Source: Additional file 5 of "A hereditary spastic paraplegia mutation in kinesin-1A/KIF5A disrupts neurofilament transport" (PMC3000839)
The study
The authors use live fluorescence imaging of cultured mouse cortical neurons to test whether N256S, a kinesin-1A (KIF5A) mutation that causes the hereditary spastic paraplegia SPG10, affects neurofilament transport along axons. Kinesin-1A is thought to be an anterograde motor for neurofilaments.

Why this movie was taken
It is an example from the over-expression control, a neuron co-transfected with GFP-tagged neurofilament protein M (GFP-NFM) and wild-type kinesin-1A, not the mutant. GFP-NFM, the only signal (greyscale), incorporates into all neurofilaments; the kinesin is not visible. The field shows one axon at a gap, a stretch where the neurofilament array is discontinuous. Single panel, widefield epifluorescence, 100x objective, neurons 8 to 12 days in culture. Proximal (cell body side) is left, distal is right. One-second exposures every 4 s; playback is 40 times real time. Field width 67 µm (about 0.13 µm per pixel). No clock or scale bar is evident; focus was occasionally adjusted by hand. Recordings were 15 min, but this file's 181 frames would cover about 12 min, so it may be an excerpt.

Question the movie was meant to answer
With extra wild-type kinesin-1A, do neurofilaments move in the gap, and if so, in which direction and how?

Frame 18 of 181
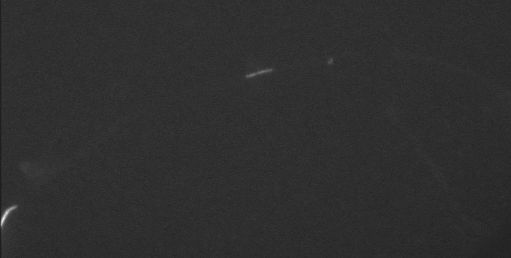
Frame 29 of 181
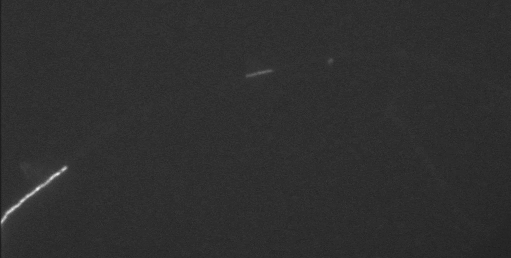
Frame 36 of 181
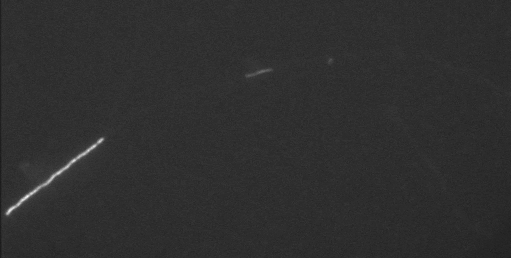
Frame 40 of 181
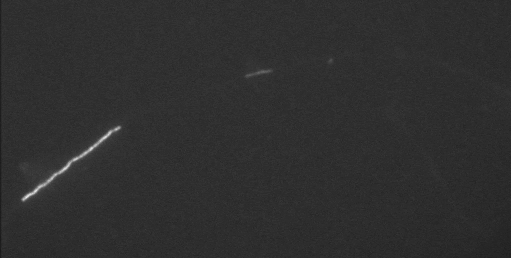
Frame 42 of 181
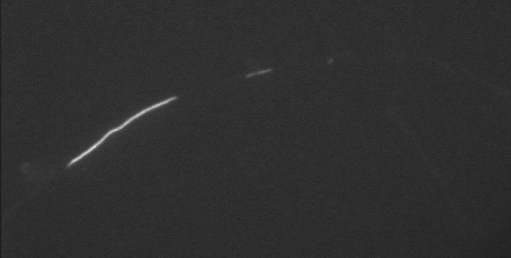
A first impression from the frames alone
Two filaments, about 9 min apart, stall with their tips at nearly the same point and bow the same way. Seen: the long filament (frames 18-21) and the second filament (frames 159-160) each halt with the leading tip at what looks like the same spot, within about 0.2 µm by eye on the close-ups. Both shafts have the same curved shape there. When the long filament runs on (frames 29-31), its shaft lies straighter through this stretch, so the curve may be partly slack rather than only the shape of the track. Inference: this site may be a local pause site, such as a microtubule end, a track-switch point or an organelle, where the front stops while motors behind keep pushing. The notes discussed the bend but not the repeated tip position. Random disengagement of motors would not predict a shared stopping point, but two filaments are few.

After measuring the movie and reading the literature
Two neurofilaments pause at one axon bend
Nine minutes apart, two of two protein filaments entering the same nerve fibre hesitated with their front ends at the same spot on a bend and took the same curved shape, but two events could be chance and the shape looks like that of the path rather than buckling against a block.

The decisive test, many filaments crossing one axon with microtubule ends labelled, cannot be run on these movies, and the one substitute (additional file 1) found no shared pause sites but would usually miss one. What follows rests on two filaments in one axon.

A neurofilament moves in runs broken by pauses. The question is whether two that entered this gap nine minutes apart were stopped by the same thing.

The observation is real, 2 of 2 filaments. The long one's front sat at (15.0, 205.9) px in frames 18-22, the second's at (15.0, 205.8) px in frames 159-160. The means differ by 17 nm, but registration limits this to 0.1-0.2 µm. The stops are unequal: the first lasted at least 16 s and ended with a slip backwards; the second is two slow frames with the tip still creeping, after an earlier pause 1.3 µm upstream.

The shared shape is also real. Both shafts lie roughly 0.13-0.26 µm to the outer side of the bend compared with the straighter long filament in most of frames 29-35. Pushing from behind against a held front is not supported: the second filament keeps the bow in 3 of 3 frames (161-163) after its front has moved on by 2-3 µm. The axon itself bends here. I infer that both filaments follow an outer path and that the long one later cuts the corner. Against a purely fixed path, that later straight form exists, and the deepest bow, frame 26, coincides with the tip sliding back 0.9 µm, so slack does occur.

Does the coincidence need a pause site? Random placement of the second filament's pauses matches at least one of the first's within 0.1 µm in 15-21% of trials and within 0.2 µm in 29-39%; a shift test agrees. Only 1 of 4 pauses matches. These odds neither exclude a site nor require one. Additional files 2 and 3 cannot be scored, and nothing enters the gap in file 4.

The source paper pools pauses as ends of bouts; Figures 2-5 show no pause positions. The nearest known result that I opened, PMC7873188, maps fixed pause sites for vesicles in C. elegans axons with many events per site. What is left as new is a two-filament neurofilament example without a shown cause.

Shown: same tip position and shape, twice. Not shown: an obstacle, a microtubule end, or pushing. The likeliest reading is ordinary pausing on a curved path; a real local site remains possible.

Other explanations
(a) Discrete local pause site (microtubule end, track switch, organelle), about 30%. For: 2 of 2 filaments stop within about 0.1-0.2 µm, nine minutes apart; filament 1 slips back then proceeds. Against: only two filaments, one slow for only two frames; chance gives a match in 15-39% of trials; no excess in S1, though that test would usually miss one site. The needed test, many filaments in one axon with microtubule ends labelled, cannot be run here.
(b) Front held while motors behind push, so the shaft buckles, about 15% (may combine with a). For: filament 1 is later straighter; frame 26 shows slack. Against: filament 2 keeps the bow in 3 of 3 frames after its front moves on. Force is not measured.
(c) Artefact (drift, duplicated frames, display), under 5%. Against: no duplicate frames, drift below about 0.1 µm by blob registration. For: the dot centroid is noisier, and four-second sampling leaves 'halt' uncertain for filament 2.

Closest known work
PMC7873188 (opened, passages), nearest: synaptic vesicle precursors in C. elegans axons repeatedly pause at, or traverse, the same positions, taken to be microtubule ends; at least 10 traversals and 5 pauses per site were required. Same: axonal cargo stopping at one position. Differs: vesicles, many events per site. What is left as new is only a two-filament, one-axon example with neurofilaments, with no cause shown.
PMC3000839 (source, opened): intermittent neurofilament pausing, no positions.
PMC4125025 and PMC7954336 (not opened, search abstracts): stop-and-go neurofilament models; the first abstract calls the movement stochastic with on-track and off-track pauses; neither abstract maps pause sites.
PMC9719553 (not opened, abstract): gliding microtubules bend strongly when the leading tip is pinned; a different polymer, in vitro.

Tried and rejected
Frame duplication or drift as cause: rejected. A second shared pause near 6-7 µm: filament 1 at 5.97, filament 2 at 7.21 µm, 1.2 µm apart, no match. Bow tracking step size in filament 1: not significant. Pooling S1 for shared sites: no excess, but hand-placed anchors, crossing filaments and low power (8% for one site), so this is weak evidence against a site. S2 kymograph: filaments overlap, and one traced path left the axon for a stretch; not scored. S3: the mobile filament overlaps a parked one through a defocused stretch, so its front cannot be followed at the bend.

